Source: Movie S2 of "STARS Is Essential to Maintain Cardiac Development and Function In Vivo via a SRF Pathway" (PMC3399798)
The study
STARS is an actin-binding protein of the sarcomere that can signal to the transcription factor SRF. The authors inject zebrafish embryos (AB strain) at the 1-cell stage with a translation-blocking antisense morpholino against zebrafish STARS, and examine heart development and function. Comparison embryos receive a five-mismatch control morpholino, or the STARS morpholino together with zebrafish srf mRNA.

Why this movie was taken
It is the STARS morpholino condition in a set of three movies of ventricular function; the others show the mismatch control and the srf mRNA co-injection. The paper measures ventricular size and fractional shortening by high-speed video microscopy. This is a single greyscale transmitted-light view, with no fluorescent marker visible. No structures are labelled; the caption says only that ventricular function is shown. Embryo age, frame rate and scale are not given for this movie; the paper's morphant descriptions are at about 48–56 h after fertilization.

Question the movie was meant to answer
How does the ventricle of a STARS morpholino-injected embryo move and change size over the heartbeat?

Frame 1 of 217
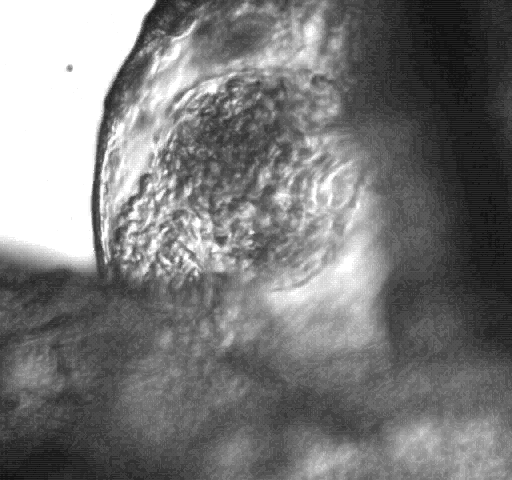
This is the two-chambered heart of a living zebrafish embryo, beating inside the pericardial sac between the head and the yolk. Blood normally enters the thin-walled atrium, crosses the atrioventricular canal into the ventricle and leaves through the outflow tract. Each ventricular beat begins when calcium released into the cardiomyocytes lets myosin pull on actin in the sarcomeres, so the wall shortens and squeezes the lumen. STARS binds actin in that machinery and can also signal to SRF, a transcription factor that drives many muscle genes. With STARS translation blocked, the question is whether the ventricle still shortens well, and whether it enlarges because it empties poorly.

At this moment the heart holds a lot of blood: densely packed, granular blood cells darken a large rounded chamber whose thin wall curves along its head side. A coarser granular compartment lies ventrally, against the mass I take for yolk. I call the darkest mass beside the heart the body side, but in the companion control and rescue movies the yolk is the darker tissue, so these two landmarks could be swapped. Which compartment is atrium and which is ventricle is therefore open. Such filling suggests a relaxed large chamber, but one frame cannot fix the phase of the beat. Clear fluid separates part of the heart from the neighbouring tissue; I would not call it oedema from this view.

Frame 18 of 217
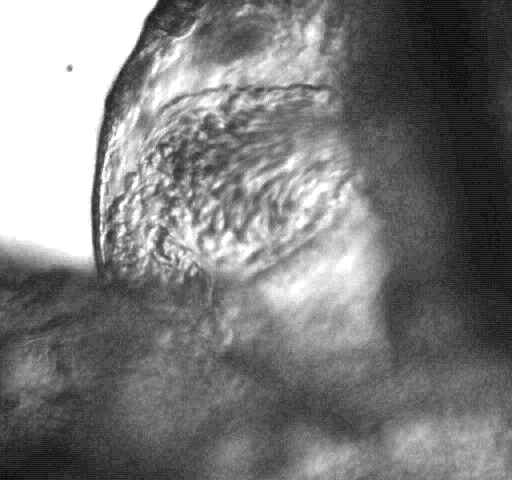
The large blood-filled chamber finishes filling, pauses, and then begins to contract from its body-side end. Blood cells first spread into the side nearest the body, and the distended wall then holds almost still until about frame 12. The body-side end then pales and its cells streak, the wall facing the head flattens, and the yolk-side wall straightens, as expected when calcium-triggered cardiomyocytes shorten almost together. The first push drives the still-crowded ventral blood slightly ventrally, and the coarse granular compartment swells toward the ventral body wall. By the end, cells nearer the middle stream toward the body, so much of the blood is probably moving that way; the streaks are motion blur, a sign of fast flow.

The sarcomeres in this morphant can therefore still generate coordinated force. Much blood remains, but the squeeze may be unfinished, so this does not yet show poor emptying. Contraction in the zebrafish heart starts at the venous pole and reaches the ventricle after a delay at the atrioventricular canal (PMC7914448). A squeeze starting at one end while the neighbour swells could thus be an atrium loading a ventricle. A ventricle contracting and displacing its neighbour could look similar.

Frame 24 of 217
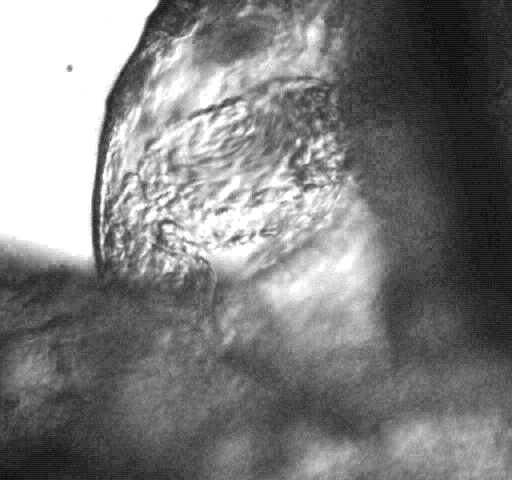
The chamber keeps squeezing, and most of its blood shifts toward the body. The head-side wall sinks inward at its outer, ventral end. The outer yolk-side border soon stops, but the edge of the blood beneath it keeps drawing in. The dense blood mass at the ventral end streams away in long streaks and leaves that region paler, so coordinated shortening in this morphant is enough to move a large share of the blood.

The blood does not simply disappear, though. By the end, a dense cluster fills the body-side end, where the wall bulges toward the head and individual cells look sharp again, which suggests they have slowed. It is collecting in a distending part of the heart. Meanwhile the granular compartment swells a little further and reaches its widest around frames 21 to 23, so both ends are loaded as the middle empties. The body-side pocket could be the next chamber filling, or the inlet end of the same chamber taking back blood. If the squeezing chamber is the atrium, the swelling granular compartment may be the ventricle receiving the forward share; if it is the ventricle, its neighbour is being displaced or leaked into. Until this is settled, the squeeze cannot be scored as ventricular shortening.

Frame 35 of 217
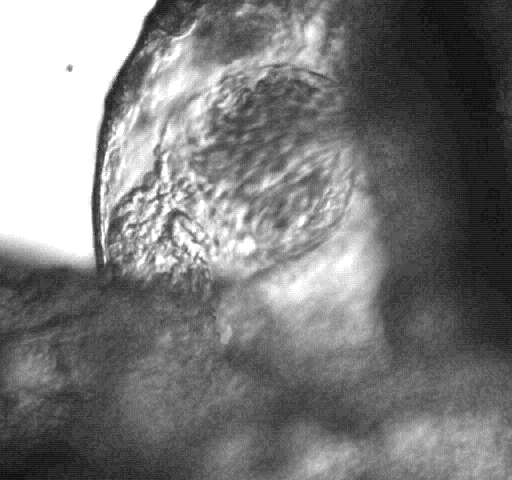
The large chamber finishes its squeeze, almost stops, then refills from its body-side end, while the granular compartment draws in. At first the head-side wall keeps sinking at its ventral end, and the dense body-side cluster stays nearly still with sharp cells. From about frame 24 the granular compartment's border retreats steadily from the ventral body wall, and its texture coarsens into folds. This retreat starts roughly eleven frames, about a fifth of a cycle, after the large chamber began to contract, so it looks like a second, delayed contraction; elastic recoil after being pushed outward would also fit. The body-side cells then blur into streaks. Within a few frames, blood spreads ventrally from the body side across the middle of the heart, and the yolk-side wall bows outward.

Because the new blood moves ventrally from the body side, the shrinking granular compartment is not its visible source. The large chamber could be an atrium taking in venous blood while a ventricle contracts ventrally, which matches the usual delayed atrioventricular sequence. It could also be a ventricle refilling from an inlet out of view. Backflow through a leaky valve is also possible, so this cannot be called a morphant defect.

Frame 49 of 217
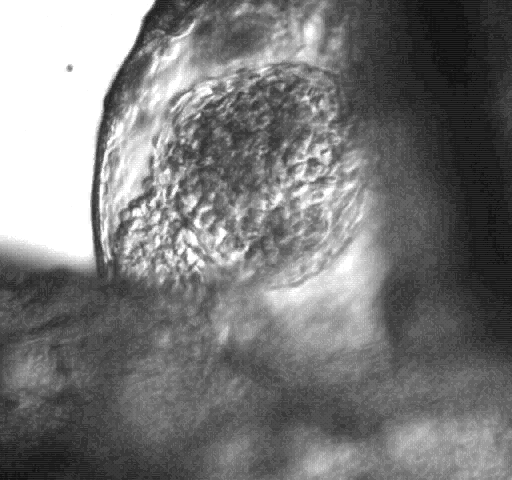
The large chamber goes from fast filling to a nearly full pause. At first its blood cells are still blurred into streaks; they then spread into the ventral end that the last squeeze had emptied, and the wall there is pushed out into a smooth curve. The yolk-side wall also bows outward. After that the outline changes little and the cells look sharp and crowded, so inflow has slowed sharply. Calcium has probably been cleared from the cardiomyocytes, leaving the wall compliant enough to stretch.

The region that collapsed is the one that refills, so one chamber squeezing and relaxing explains the large compartment well. The granular compartment does the opposite: it shrinks further in the first few frames, then stays folded and compact while its neighbour fills. Two chambers working out of phase would do this. If the large one is the ventricle, the granular atrium is emptying into it, although the visible stream comes from the body side instead. If the large one is the atrium, the granular compartment is a ventricle held contracted. This morphant wall clearly relaxes and refills, but whether it is enlarged cannot be read from this interval.

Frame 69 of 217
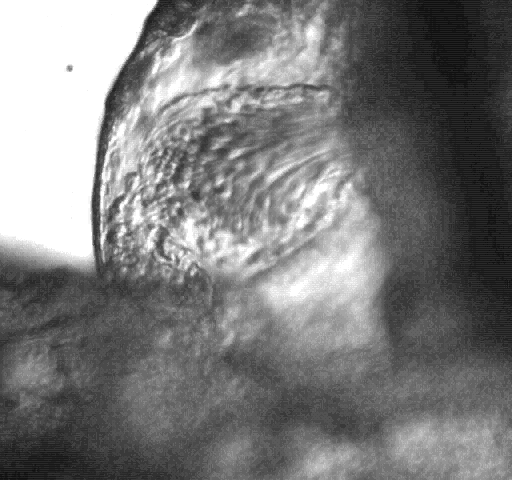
The large chamber waits, full and relaxed, then starts a second beat. While its wall holds a rounded shape and its crowded cells stay sharp, the coarse granular compartment loosens and its border creeps headward and ventrally back to its resting position, so that compartment is relaxing or taking in blood. Around frame 62 the large chamber's wall contracts abruptly at the body side: the head-side arch flattens, the bulging yolk-side wall straightens, and blood cells blur into streaks converging toward the body.

The body-side half moves first, while ventral cells remain crowded and are at first pushed slightly ventrally. The granular compartment, which had not shrunk beforehand, swells abruptly in the same frames. An atrium contracting from its venous end and loading a ventricle would give this order; a ventricle displacing or leaking into an atrium could also swell it. The lack of a granular contraction before the squeeze counts against that compartment being a normally beating atrium. The still images do not show electrical spread directly.

This onset closely resembles the first, 51 frames earlier, so this morphant cycles regularly so far and recruits both walls quickly. Much blood remains this early in the squeeze, so fractional shortening cannot yet be judged, and chamber identity stays open.

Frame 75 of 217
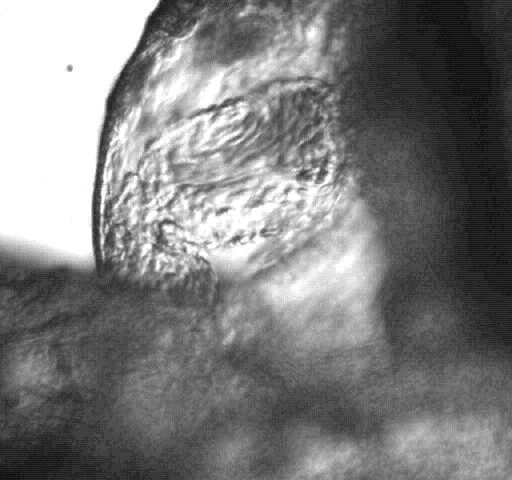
The heart makes its fast squeeze, driving blood out of the ventral part and into the body-side end. Within six frames the crowded ventral cells accelerate into long streaks, and the head-side wall sinks into an oblique slope. The blood-filled lumen narrows to a channel, and a broad band of brighter tissue now separates it from the outer yolk-side border. The outer border moves less than the lumen's edge, so part of this band is probably myocardium thickening as its cells shorten, though emptied or folded wall could look similar.

At the end, blood packs into a rounded body-side pocket whose wall bulges headward and whose cells look sharper, so they are slowing there. This repeats the previous squeeze about 51 frames later, and so supports a regular rhythm and coordinated contraction in this morphant. It also makes my simple single-chamber reading less secure: the pocket could be a second chamber, an outflow segment or a later-contracting part of the same one. Outward wall motion alone would therefore underestimate emptying, and impairment still needs the control.

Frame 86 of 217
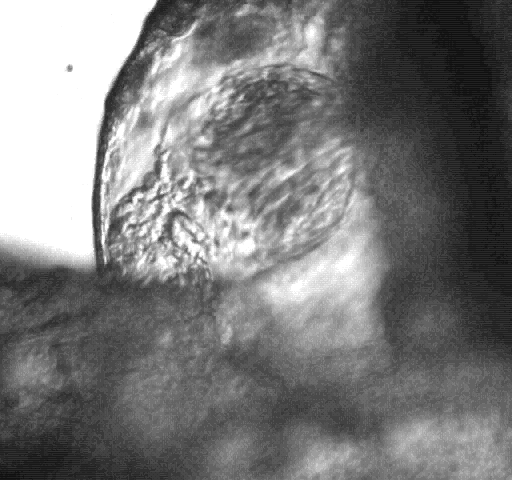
The large chamber ends its second squeeze, pauses, then relaxes and refills, while the granular compartment shrinks. At first the head-side wall creeps inward at its ventral end while blood cells gather into a compact, sharp-edged cluster at the body-side end, so flow there has nearly stopped. Through the same frames the granular compartment's border retreats from the ventral body wall and its texture coarsens into folds. Then, within about four frames, the cluster's cells blur into streaks, it widens ventrally, and blood spreads into the band of bright tissue along the yolk side as that wall bows outward. Cardiomyocytes there have probably cleared calcium and released their myosin cross-bridges.

The granular retreat begins just as the large chamber's squeeze is ending, so the ventral tissue is not simply slow to relax: it is getting smaller while its neighbour pauses and reopens. A delayed second contraction, as of a ventricle after an atrium, fits; so does recoil of a compartment that had been pushed outward.

Blood filling the bright band suggests much of it was collapsed or folded wall rather than only thickened myocardium. The same sequence occurred about 51 frames earlier, so this morphant's filling is also regular. The body-side cluster may be blood left in, or pushed back to, one end of a single chamber, or it may lie in a second chamber where it says nothing about poor emptying.

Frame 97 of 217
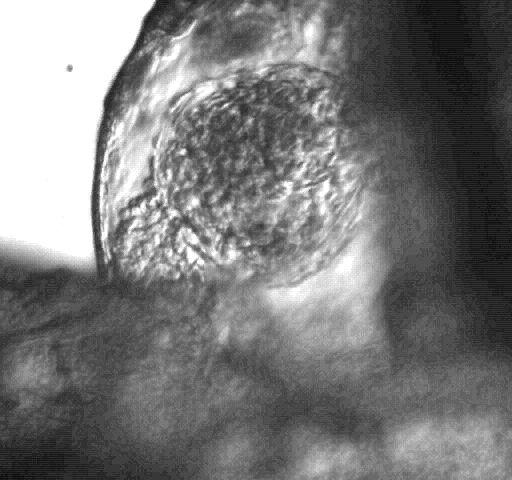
The large chamber completes its second refill: its ventral end, last to relax, opens and takes in blood, and inflow then slows sharply. Over the first four or five frames, blood cells still blurred into streaks spread from the body side into the collapsed ventral end and the pale corner beside the yolk. The ventral wall unfolds into a smooth arch. The cells then look sharp and crowded, while the yolk-side wall keeps bowing out slightly. Fast filling followed by near-stasis suggests that pressure across the inlet has nearly equalised as the relaxed wall stretches.

The same region refilled at the same point about 51 frames earlier, so this morphant relaxes reproducibly as well as contracting. Only the headward part of the ventral tissue opens out. The coarse granular part beside the yolk instead finishes drawing in and then stays compact and folded, so it is a separate structure working in the opposite phase. It may be a ventricle still contracted while an atrium fills, or an emptied atrium beside a filling ventricle. The source of the blood remains hidden, so leaky-valve backflow is still possible.

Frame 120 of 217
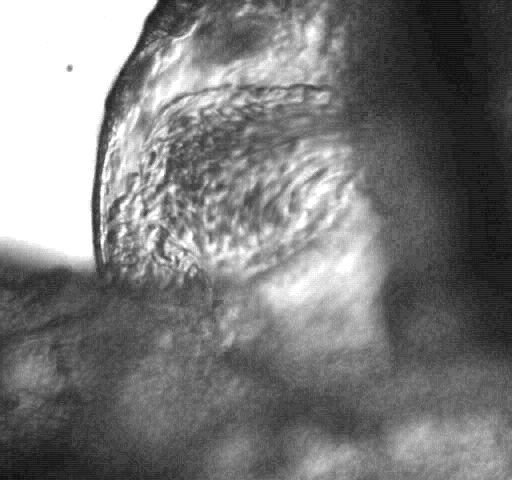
The large chamber rests full, then launches its third squeeze, again starting at the body-side end. For about 15 frames its wall stays rounded and its crowded cells stay sharp. Contraction then begins on the body side, which pales and streaks while ventral cells remain packed. Within about four more frames the head-side wall flattens, the yolk-side wall straightens and streaks converge toward the body. Beneath the head-side wall a paler layer now separates its outer edge from the blood, perhaps myocardium thickening as sarcomeres shorten.

Onset again comes about 51 frames after the last, so this morphant's rhythm is steady across three beats, and an early body-side start has repeated.

During the rest, the granular compartment loosens and spreads headward along the ventral border, so it is relaxing or collecting blood. It does not shrink before the squeeze; as the large chamber contracts, it swells further toward the ventral body wall. A ventricle relaxing slowly and then being loaded by an atrium would behave this way. An atrium should contract before its ventricle, and no such priming contraction is seen, though displacement by a contracting ventricle could still explain the sudden swelling.

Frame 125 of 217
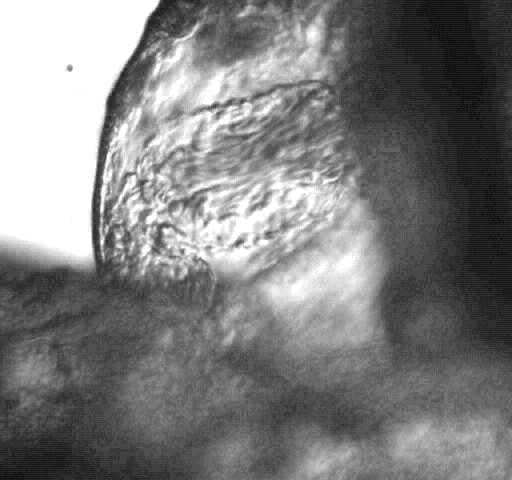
The heart makes the forceful part of its third squeeze, and the large chamber's ventral end empties last. Blood nearer the body is already streaming while the ventral cells stay packed; over the next two or three frames they too stretch into streaks and the dense cluster vanishes. The head-side wall drops into an oblique slope, and the lumen narrows to a channel as its yolk-side edge moves much farther than the outer border, which is now almost still. Thickening myocardium and folded inner wall probably both fill that gap. Blood again begins to collect toward the body-side end, so this morphant's squeeze repeats closely on a third beat.

The granular compartment reaches its widest against the ventral body wall and shows a rounded lobe toward the yolk. Its enlargement while its neighbour contracts does not name the chambers: a ventricle receiving blood from a contracting atrium would enlarge, and so would an atrium filling, leaked into or displaced while a ventricle contracts. Since it swells only once the large chamber has begun to shorten, transfer or displacement of blood from that chamber is more likely than independent venous filling. The body-side pocket remains unidentified.

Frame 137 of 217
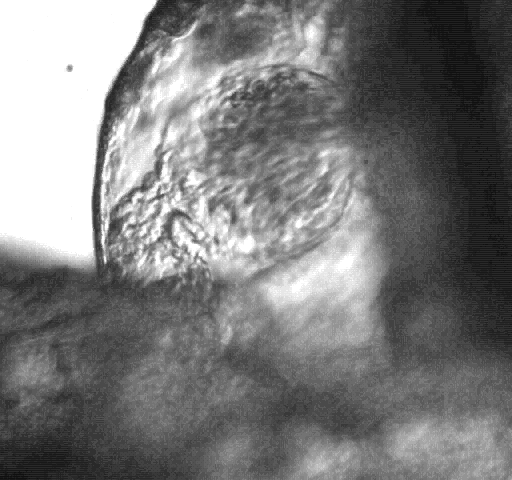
The large chamber finishes its third squeeze, nearly stops, then begins to relax and refill, while the granular compartment draws in. Over about six frames the head-side wall sinks further at its ventral end, and streaming blood slows into a compact cluster of sharp cells at the body-side end. From about frame 126 the granular compartment's border retreats steadily from the ventral body wall and its texture turns coarse and folded. Cells then blur again as blood spreads toward the yolk side, filling the pale band there while that wall bows outward, matching the previous beat about 51 frames earlier.

At end-contraction the cluster has a sharp edge, with folded wall beside it. That edge then shifts ventrally as blood advances, which fits a front moving through one reopening lumen better than a fixed valve, though a second chamber expanding is not excluded.

The granular retreat begins several frames before any refilling, so it is not driven by suction from the reopening chamber. Delayed contraction of that compartment, as in a ventricle following its atrium, or recoil from its earlier swelling are the better explanations. Its yolk-side lobe persists through the squeeze and recedes later, as refilling begins.

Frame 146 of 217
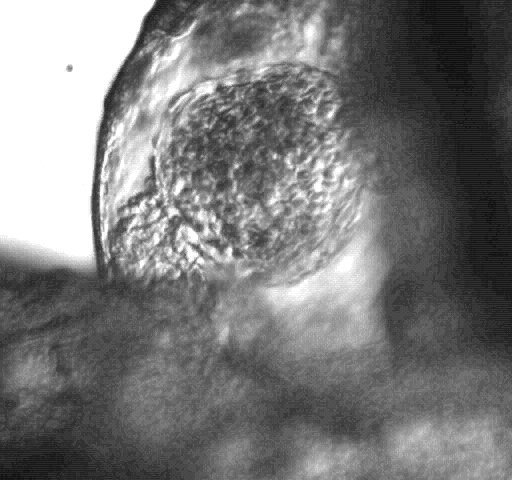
The heart completes the fast part of its third refill and settles toward rest. Over the first four frames, blurred blood cells pour into the ventral end. The wall there lifts from a crumpled slope into a rounded shoulder, while the yolk-side wall bows outward. Little of the outline changes afterward, so most of the volume enters early, as expected when a relaxed, compliant wall accepts blood until the driving pressure fades.

Ventral cells look sharp first, while cells nearer the body and yolk side remain streaked for a few more frames. Flow therefore dies away last near the body, supporting an inlet on that side, although backflow through an outlet there is not excluded. The coarse granular compartment persists beside the filled chamber.

A pale layer lines the headward ventral wall even now, in relaxation. I earlier suggested such a layer was myocardium thickening during contraction; its presence here means it may simply be the wall itself, perhaps with cardiac jelly. This morphant's relaxation has now repeated on three beats.

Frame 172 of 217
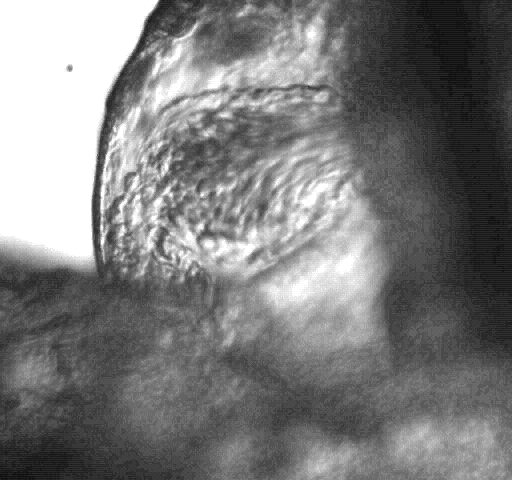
The full large chamber rests, then fires a fourth squeeze, while the neighbouring granular compartment expands in two steps. Through the rest the large chamber's wall barely moves and its blood cells stay crowded and sharp, but the granular compartment spreads headward along the ventral border, and its coarse, folded texture loosens into finer, cell-sized grains. This fits a collapsed wall unfolding as blood enters. Because it starts while the large chamber is still, passive displacement by a contracting wall cannot explain all of it.

The contraction itself again starts on the body side, where blood streaks while ventral cells remain packed. Within about four frames the head-side wall flattens and the yolk-side wall straightens. The timing fits the 51-frame cycle, so this morphant's rhythm stays regular.

As the squeeze begins, the crowded ventral blood is first pushed slightly ventrally and the granular compartment swells abruptly toward the body wall, without having contracted first. Slow expansion and then a sudden boost during the neighbour's contraction resemble a ventricle filling passively and then being loaded by its atrium. An atrium filling while a ventricle contracts remains possible, because most of the later streaks run toward the body and no jet between the two is resolved.

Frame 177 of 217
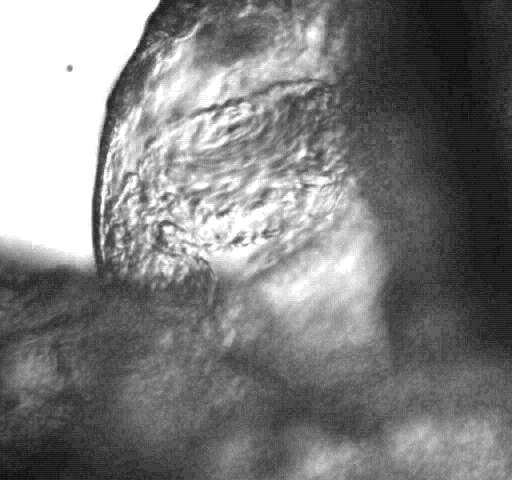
The heart makes the forceful part of its fourth squeeze, narrowing the large chamber's blood-filled lumen from both sides while the ventral end empties last. The dense ventral cell cluster lasts only two or three frames before drawing out into bodyward streaks and dispersing. The head-side wall drops into an oblique slope, and pale, wrinkled tissue widens beneath it as well as along the yolk side. Because that wrinkled texture appears as the lumen shrinks, the tissue is probably myocardium both thickening and folding as its sarcomeres shorten. Blood then gathers at the body-side end, where the wall bulges headward, closely repeating the squeeze about 51 frames earlier. The yolk-side wall has moved in as far as on every earlier beat, so this morphant shows no obvious weakening between beats.

The granular compartment is again at its widest, with a rounded lobe toward the yolk. A ventricle loaded by a contracting atrium would do this. So would an atrium filling, or displaced, as a ventricle contracts, or one swollen by leakage back through an atrioventricular valve. I see no streaks leading into it at this stage.

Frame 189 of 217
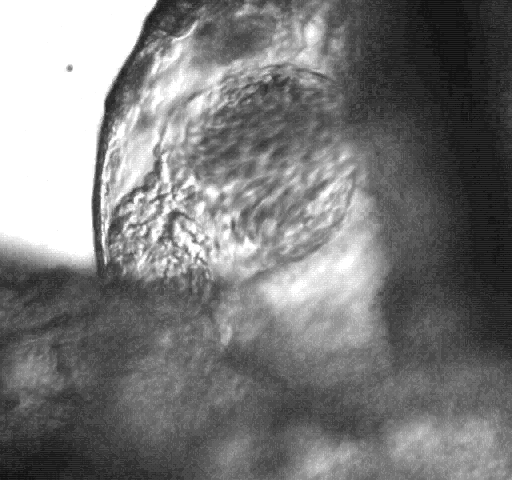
The large chamber ends its fourth squeeze, nearly stops, then relaxes and starts refilling, while the granular compartment draws in throughout. The head-side wall creeps inward ventrally while slowing blood packs into a sharp-celled cluster at the body-side end. That cluster then blurs and spreads ventrally, and the yolk-side wall bows out as its cardiomyocytes probably release their cross-bridges. The large chamber's ventral wall again lags, still wrinkled, about 51 frames after the same stage of the last beat.

Blood does not simply advance from the cluster: a curl of streaks appears beside it, toward the yolk, and widens into curved streams along that wall, with a pale strip briefly between them. This weakens my earlier picture of one advancing front; a swirling inflow, a fold or a second lumen could explain it.

The granular compartment's ventral border begins to retreat by about frame 178, well before the refill, and only its yolk-side lobe waits until late in the filling to recede. The compartment therefore starts shrinking before its neighbour opens. A ventricle contracting after its atrium fits this order on every beat so far. Recoil remains possible, but an atrium emptying passively into a relaxing ventricle does not explain the early start, and I see no stream joining them.

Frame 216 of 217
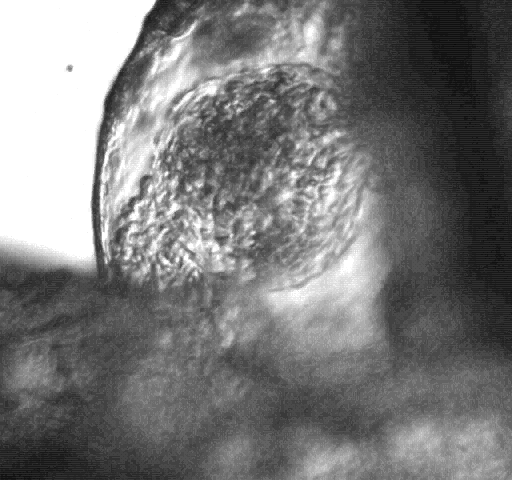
The large chamber finishes its fourth refill and then rests, full. Blood streaks give way first to sharp, crowded cells at the ventral end, then nearer the body, while the yolk-side wall bows out a little further. Its outline then barely changes, as expected of a relaxed wall that inflow no longer stretches. Body-side cells keep drifting slowly ventrally for much of the rest, so a trickle of inflow continues from that side. At the very end those cells start to jitter and blur, just when the 51-frame cycle makes a fifth squeeze due, but no wall movement is clear yet.

The granular compartment completes its inward movement in the first few frames, stays folded, and then loosens, its edge spreading headward during the second half of the rest. It is therefore smallest when the large chamber has just filled and expands only afterwards. A ventricle relaxing after its own later contraction would do this, and so would a compliant atrium collecting blood, but no stream shows its inlet.

Over four beats, this morphant contracts and relaxes regularly. Reduced fractional shortening or ventricular enlargement can only be judged by measuring it against the mismatch control.

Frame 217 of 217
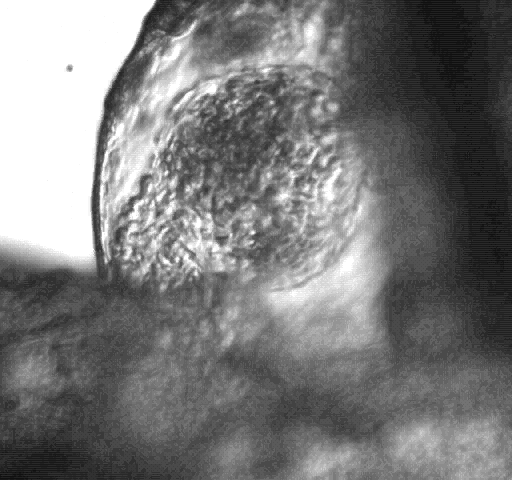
The fifth beat is probably starting at the large chamber's body-side end, while the rest of the wall is still in its relaxed, full shape. Cells at that end shift slightly toward the yolk and body and blur, much as they did in the first frame or two of each earlier squeeze, and the 51-frame cycle makes a contraction due exactly now. The head-side arch and yolk-side bulge keep their outline, the ventral blood cells stay crowded and sharp, and the granular compartment has not begun to swell, so shortening has not yet reached the wall as a whole.

An early start at the same end on every beat suggests that this end is activated first. In the zebrafish heart the beat is initiated at the venous pole (PMC7914448), so this could be the inlet end of an atrium; the inlet end of a ventricle activated from a hidden atrium is also possible. A small image-wide flicker in this frame adds to the apparent change, and the movie ends before wall motion can confirm the squeeze.

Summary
In a zebrafish embryo's heart, calcium-triggered sarcomere shortening squeezes blood out of each chamber, and relaxation lets it refill. This STARS morphant completes four similar beats 51 frames apart and probably starts a fifth in the last two frames; real times are unknown because the frame rate is not given. The large chamber rests full of crowded blood cells (frames 1, 49, 97, 149, 200). Squeezes start at its body-side end at about frames 12, 63, 114 and 165. The crowded ventral blood is first nudged ventrally, then most of the blood streams toward the body, the walls flatten, and the ventral end empties last. Blood collects at the body-side end, almost stops, and then refills the chamber from that side. The granular compartment beside it works out of phase on every beat: it swells as the large chamber squeezes, is widest about ten frames after onset, draws in while the large chamber pauses and refills, and loosens during the rest. Chamber identities and flow routes remain inferred.

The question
The movie answers it partly. The large chamber changes from a rounded, distended shape to a narrow channel with a sunken head-side wall and folded yolk-side tissue (around 24–30, 75–80, 125–131, 177–183), then reopens. The area darkened by packed blood falls to roughly half on each squeeze, and the yolk-side wall moves in equally far each time, so contraction and relaxation persist in this morphant without beat-to-beat weakening. That is not fractional shortening of the ventricle, because it is not certain that the large chamber is the ventricle. The delayed shrinking of the granular compartment fits an atrium (large) followed by a ventricle (granular); the caption's emphasis on the ventricle is compatible with either. The mismatch-control movie also repeats every 52 frames or so, but frame rates are not stated. In the rescue movie, where blood cells have a similar grain, the chambers look smaller than the large one here, but view and scale differ. One embryo per condition cannot establish enlargement, reduced shortening or rescue by srf.

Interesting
Blood gathers at the body-side end late in every squeeze, and refilling spreads from there. It could be blood pushed back toward a venous inlet, residual blood, a second chamber, or outflow blood returning through a leaky valve. The repetition is certain; the cause is not. Reversing flow is also normal in young zebrafish hearts before valves form (PMC2773122), so it is not by itself a morphant defect. Tracking labelled red cells in a heart with marked myocardium and valves would separate these.

Contraction starts at the body-side end on every beat, and the ventral end of the large chamber empties and reopens last. Zebrafish beats start at the venous pole (PMC7914448), so the body-side end may be the inlet; flow geometry could also contribute to the lag. I am fairly sure of the order and unsure of its cause. Voltage or calcium imaging, compared with mismatch controls, would test it.

The granular compartment starts to shrink about eleven frames, a fifth of a cycle, after the large chamber begins to contract and before that chamber refills. A ventricle contracting after its atrium is the simplest reading; recoil of an atrium pushed outward by a contracting ventricle is the main alternative. My confidence is moderate at best. High-speed imaging of atrial and ventricular myosin reporters, with tracked blood flow, in morphants and controls would decide it.

